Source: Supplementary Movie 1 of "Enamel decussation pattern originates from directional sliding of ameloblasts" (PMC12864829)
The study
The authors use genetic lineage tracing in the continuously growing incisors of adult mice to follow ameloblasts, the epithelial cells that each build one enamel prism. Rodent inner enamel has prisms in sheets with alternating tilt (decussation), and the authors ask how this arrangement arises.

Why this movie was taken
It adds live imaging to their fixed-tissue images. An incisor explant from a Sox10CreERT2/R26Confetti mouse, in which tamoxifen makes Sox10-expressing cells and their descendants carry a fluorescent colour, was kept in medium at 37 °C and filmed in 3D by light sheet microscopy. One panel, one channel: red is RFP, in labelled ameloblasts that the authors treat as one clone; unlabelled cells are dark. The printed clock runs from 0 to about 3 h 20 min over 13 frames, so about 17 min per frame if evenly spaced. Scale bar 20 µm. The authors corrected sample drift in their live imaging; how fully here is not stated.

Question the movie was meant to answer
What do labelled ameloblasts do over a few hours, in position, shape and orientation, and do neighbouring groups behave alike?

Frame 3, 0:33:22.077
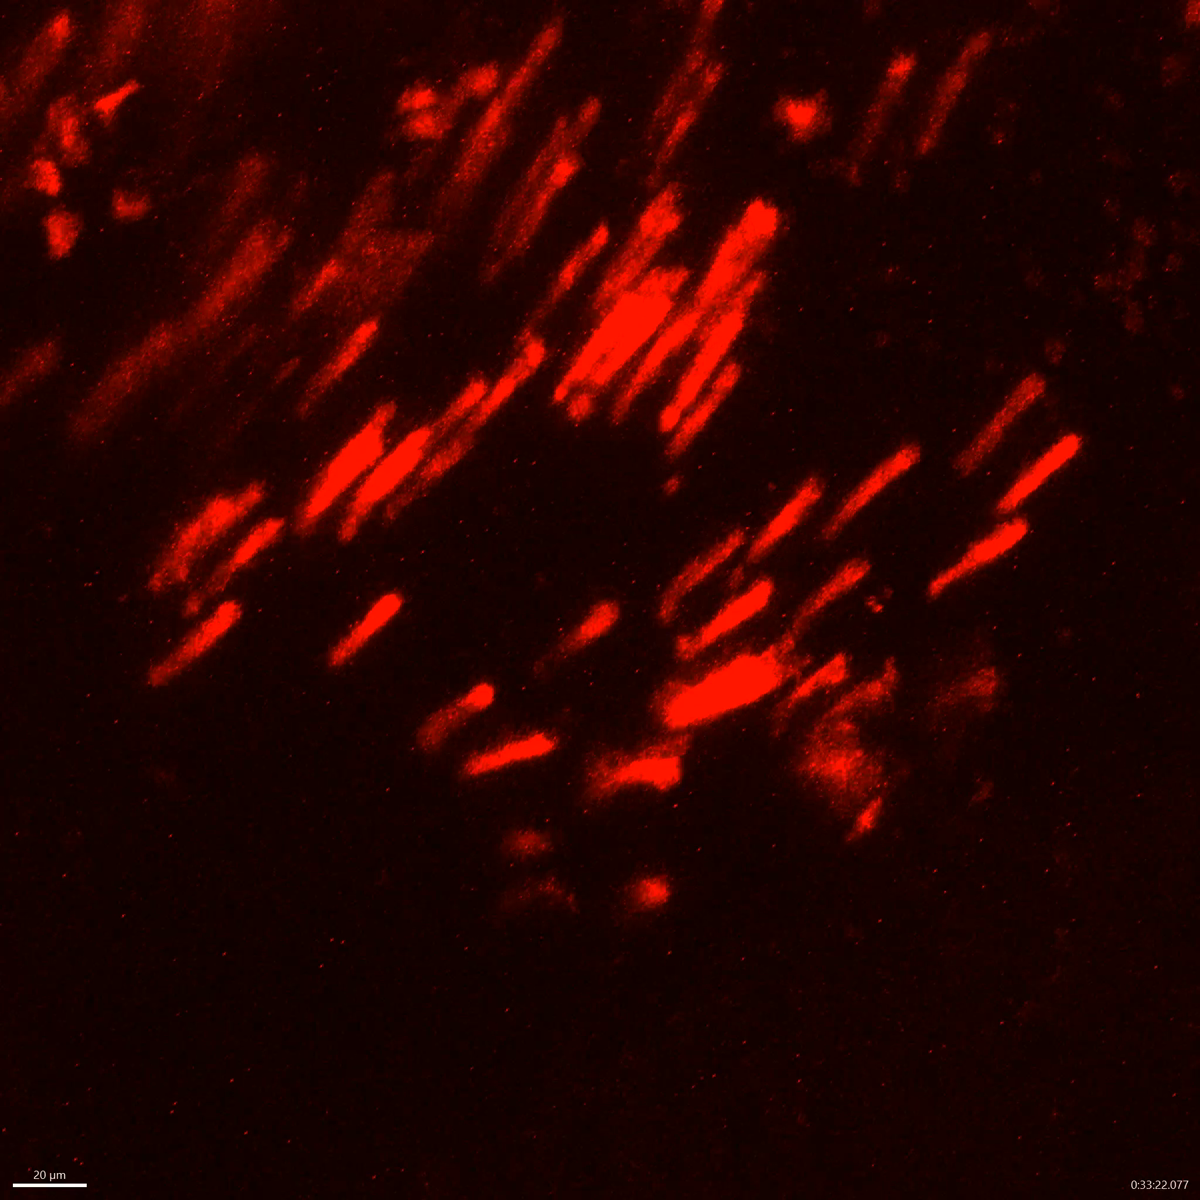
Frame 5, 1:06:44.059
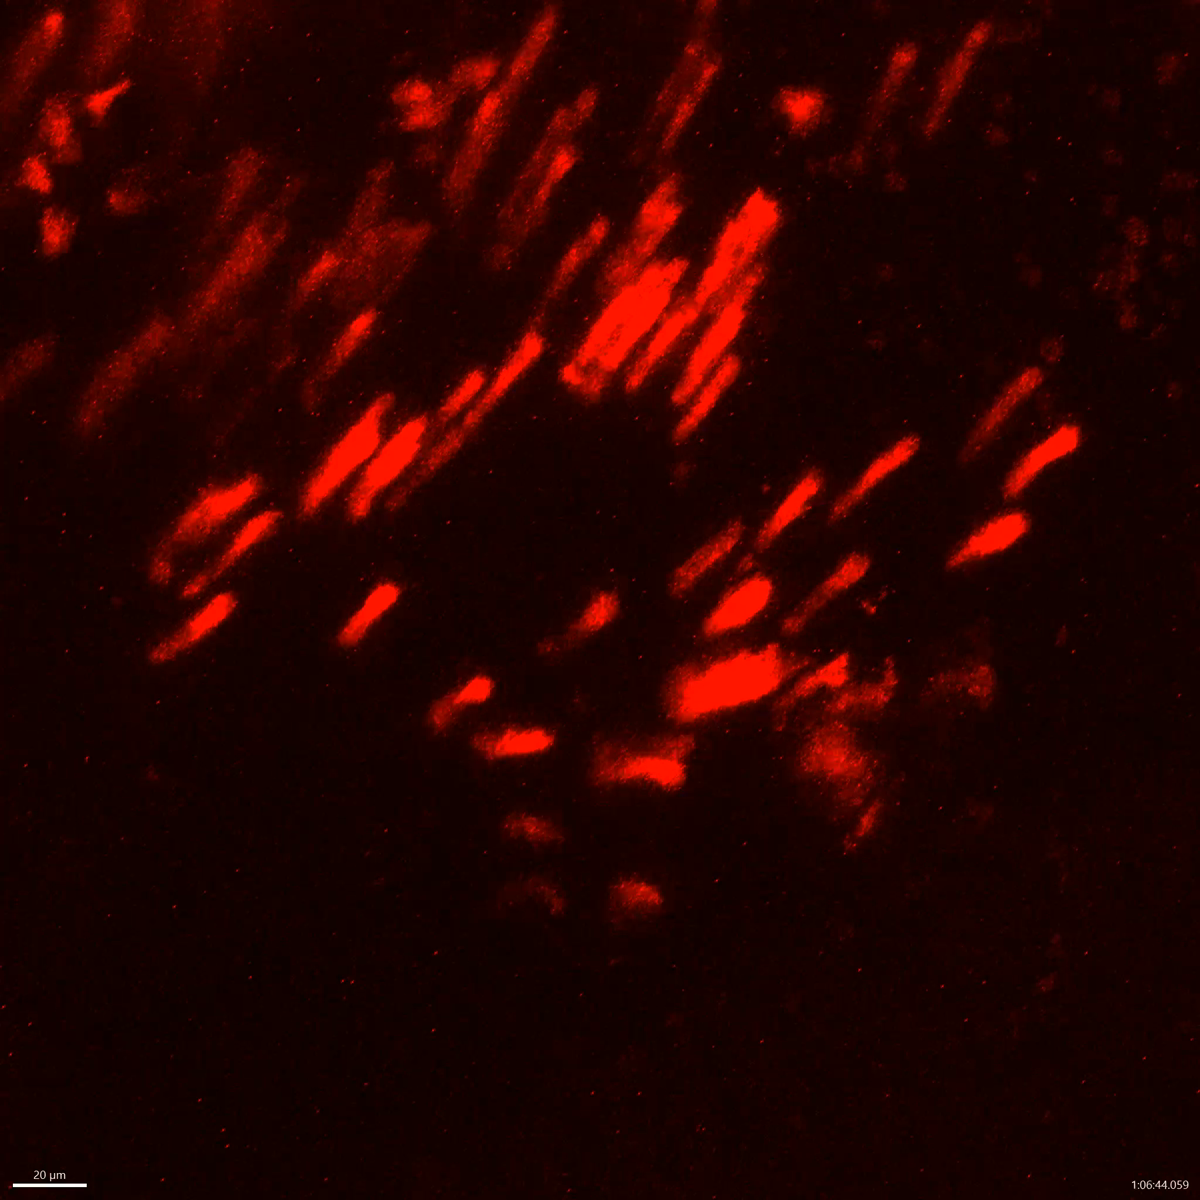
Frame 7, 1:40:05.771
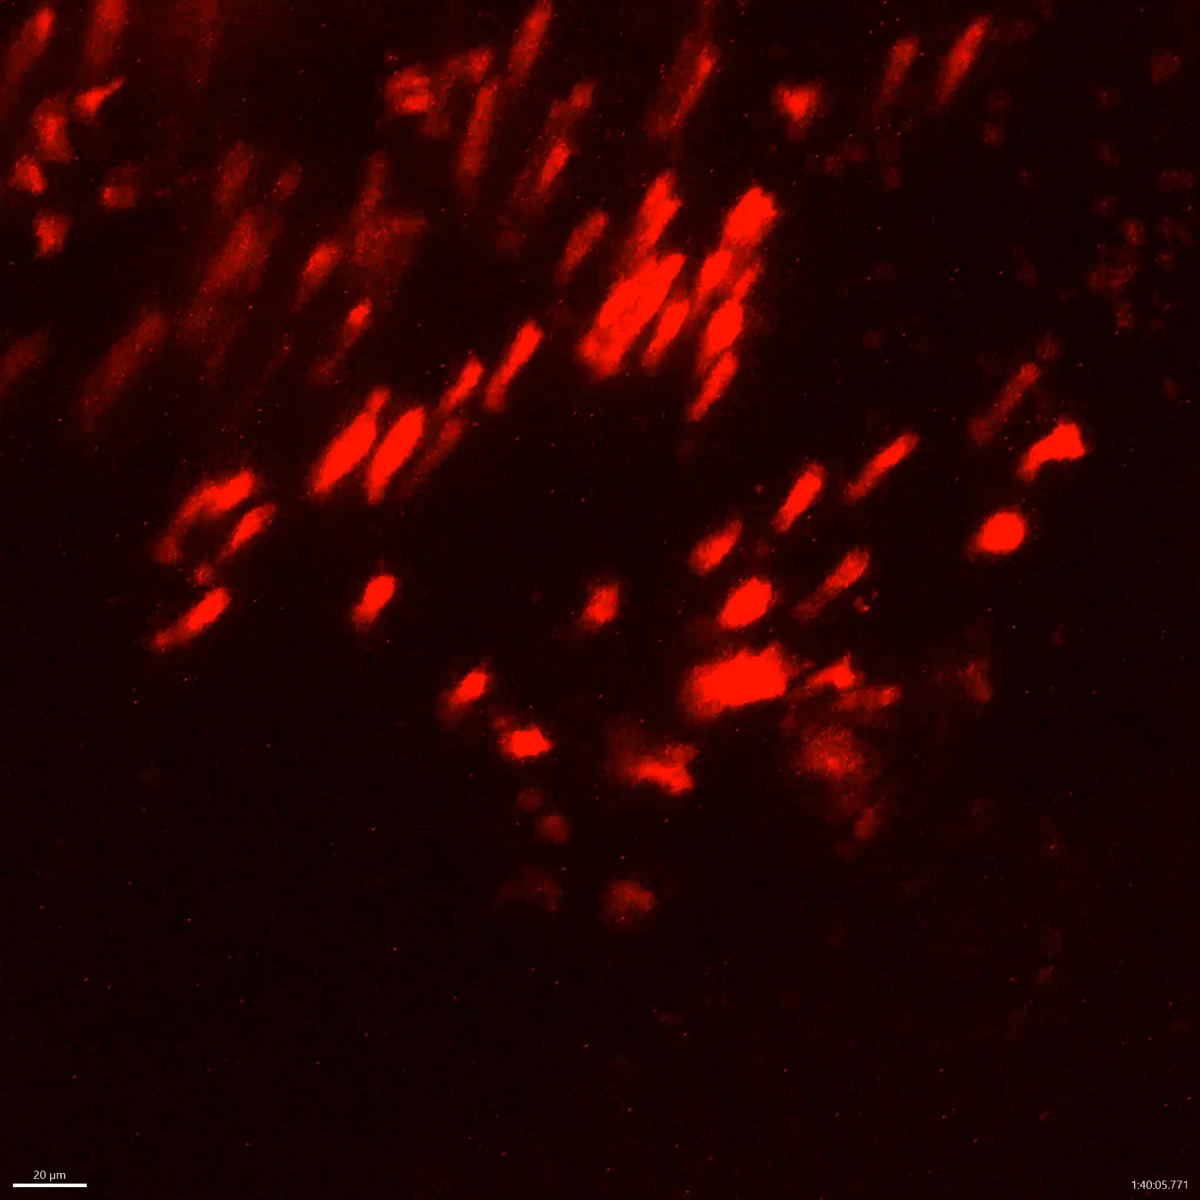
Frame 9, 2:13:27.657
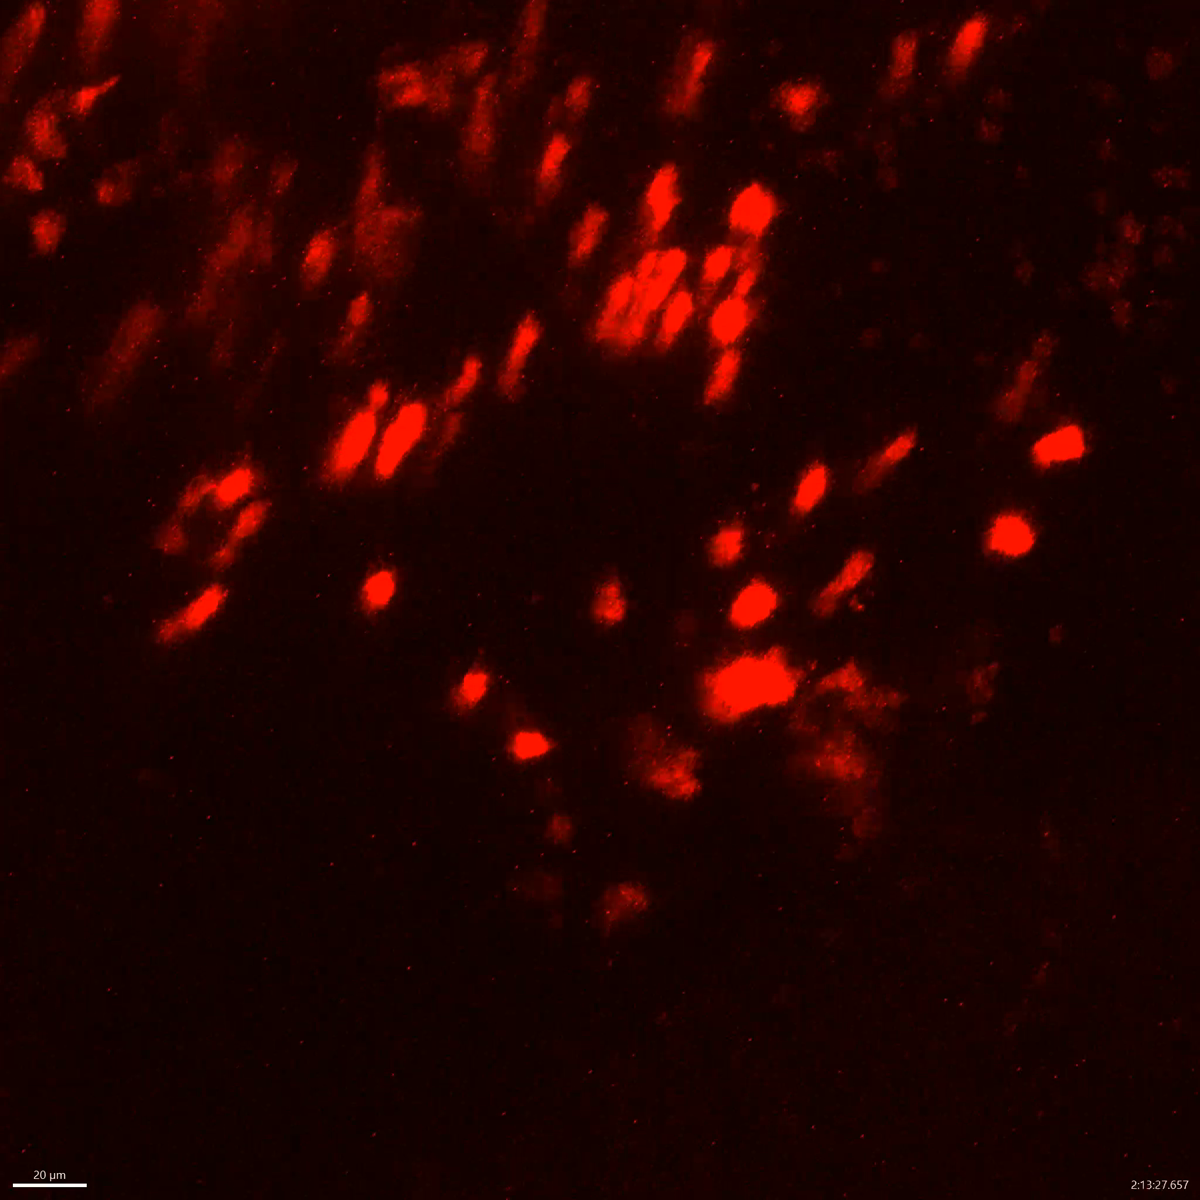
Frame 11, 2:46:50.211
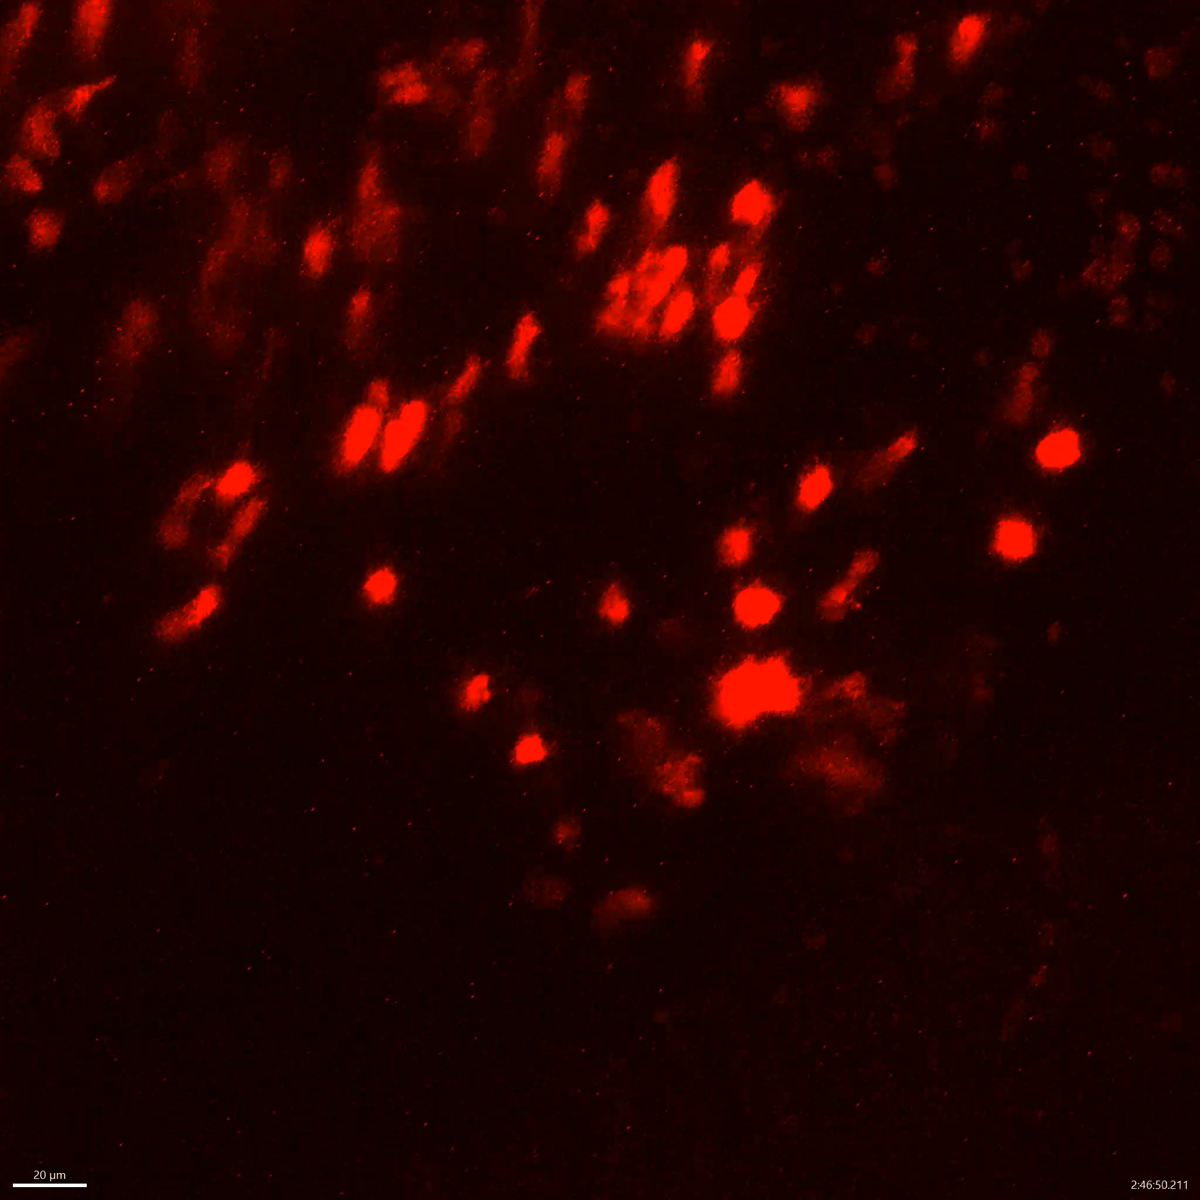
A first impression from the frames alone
Ameloblasts on both sides shorten from the same end. Seen: the end facing the initial shared movement stays nearly in place while the opposite end draws in, in isolated lower rods and later in upper rods. Some lower cells already have a bright, bulb-like leading part and a dim tail at 0:16, and the tail is what later disappears. Inference: the cells share a polarity in which one end is better anchored or stiffer, and the early bright-dim asymmetry may predict the retracting end. Loss of distal anchorage, such as Tomes' processes pulled from matrix, or of basal contact with stratum intermedium could each give this. Leading-end spacing between some isolated lower neighbours stays roughly constant while their lengths fall by half or more, which argues against rigid tilting of the whole explant as the only cause.

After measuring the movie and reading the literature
Filmed enamel cells shorten from the same end
In a mouse incisor kept alive under the microscope, all 12 rod-shaped enamel-forming cells that could be tracked singly shortened in the image mainly from the same end, and about half clearly swelled as they did so, so part of what looks like cell migration is one-sided shortening.

Ameloblasts are tall columns with an enamel-facing (apical) end and a basal end. This movie was taken to see them migrate. It cannot tell us which end is which, or true 3D length: it is a saturated 2D view of one explant without markers. Within that limit it shows the columns collapsing, mainly from one end.

I tracked twelve isolated cells against three dim round cells. In the first 33 minutes the cells slide together towards the upper right with little length change. They then shorten. From about frame 3 to frame 12 the lower-left end comes in by a median 69 px (about 19 µm), the upper-right end moves 12 px (about 3 µm), and projected length falls to 42%. The lower-left end moves more in 12 of 12 cells at three thresholds and with each fiducial; with no correction, one threshold gives 11 of 12. Four of five upper ribbons agree, three noisily; one was lost. The observation holds for the cells counted.

Is it shape change or projection? A tilting rod should not thicken. By a strict width measure six of twelve cells (a, f, g, i, k, l) clearly thicken, one is marginal and five do not. Estimated volume stays at 0.70-0.89 in five cells but falls to 0.23-0.61 in seven, so general volume conservation is not supported. Simulated dimming explains little in bright cells and makes them thinner, but could explain much in dim cells c, e and m; the reference cells do not dim. One-sided rounding is well supported in half the cells and only likely in the rest.

The first reader's interpretation is partly supported. Shared polarity is a fair description. The dim tail does not predict how much a cell shortens; the weak trend is reversed, and because every cell retracts the same way, direction cannot be tested. Stable lead-end spacing is weak evidence. Loss of apical or basal anchorage is untested.

The source paper reads this movie as clusters moving in opposite directions. Fig. 5b visibly contains the rounder cells, uncommented, and its arrows all point up and right. After frame 3, half the length loss accounts for a median 71% of midpoint displacement; counted from frame 1 to frame 7, the lead-end slide is larger in seven of eight cells. So shortening dominates the later motion, not all of it, and this does not touch the fixed-tissue evidence.

The likeliest cause, by inference, is columnar cells collapsing in a dissected, imaged explant. The nearest paper opened, PMC10620228, tracked positions, with no end-by-end measurement in the passages read. Rounding under stress is ordinary; what is left as new is the uniform end and its share of apparent migration.

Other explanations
1. TILT TOWARDS THE VIEWING AXIS (main cause overall 0.12; contributor in some cells 0.35). For: only projected length is seen; b, c, h and m hardly widen by inscribed circle and e narrows. Against: a, f, g, i, k and l thicken 1.3-1.8-fold, which a tilting rod should not. Deciding test: 3D stack; cannot be run here.

2. DIMMING OR LOSS OF FOCUS OF A DIM TAIL (main cause overall 0.06; could be large in c, e, g, m and dim upper cells). For: simulated dimming gives the same direction, 30-51 px there. Against: only 4-12 px in bright cells, which it narrows; the three fiducials did not dim. g also thickens 1.5-1.7-fold, so dimming alone does not fit it.

3. DIRECTED MIGRATION, the authors' reading (main cause after 33 min 0.1). For: an early lead-end advance of about 28 px relative to fiducials and 5-24 px later in 11/12. From frame 1 to frame 7 lead-end movement exceeds half-shortening in 7 of 8 cells, so migration or tissue slide is the larger part of total displacement there. Against: after frame 3, half the length loss accounts for a median 71% of midpoint displacement. The slide is shared and one-directional, and explant relaxation or residual drift is not excluded.

4. SHRINKAGE OR DYING (0.15 as the nature of the change in the low-volume cells). For: estimated volume falls to 0.23-0.61 in seven cells. Against: dimness biases this estimate; no viability marker.

5. NORMAL TRANSITION-STAGE SHORTENING (0.05). Unlikely at this speed by inference; not tested.

6. DIM TAIL AS PREDICTOR: direction matches 12/12 but never varies, so it is untestable; amount goes against the claim.

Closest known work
Nearest opened: PMC10620228 (opened in part; figures and movies not viewed). Same: ex vivo time-lapse of labelled incisor ameloblasts, 12 h at 37 °C, moving one way (towards the incisal tip) while other cells stay. Differs: 4-5 day old mice, Amelx-tdTomato, positions tracked; no measurement of length or of each end in the passages read. Left as new: end-by-end measurement showing uniform one-ended shortening, and its share of midpoint displacement.

PMC12864829 (source, opened): same movie read as migration; rounding visible in Fig. 5b, unreported.

PMC9751369 (opened by keyword): HAT-7 cells become tall on enamel matrix proteins and flat without; cites loss of elongation with truncated ameloblastin. Supports a link between matrix contact and height, not live retraction.

PMC11898890, PMC12869563 (not opened, abstract openings): Cobl loss raises ameloblast height; an ameloblastin mutant has stunted ameloblasts with lost polarity. No end-specific dynamics in what was seen.

Nine searches returned no report of live one-ended ameloblast shortening; titles and abstracts of open papers only.

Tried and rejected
Whole-image phase correlation as drift reference: rejected, follows the cells. Speckle near the lower group: tracker jumped. Ribbon U2: lost, not counted. Moment-based width as the only width measure: narrowed after the inscribed-circle check cut thickening from 10/12 to 7/12, six of them clear. Volume conservation as a general claim: dropped. Tilt as the only cause: rejected for six cells, open for the rest. Dimming as the only cause: rejected for bright cells, kept as a contributor in dim ones. Dim tail as predictor of amount: not supported. Lead-end spacing: judged weak, since parallel tilting rods would also keep their pivots apart.

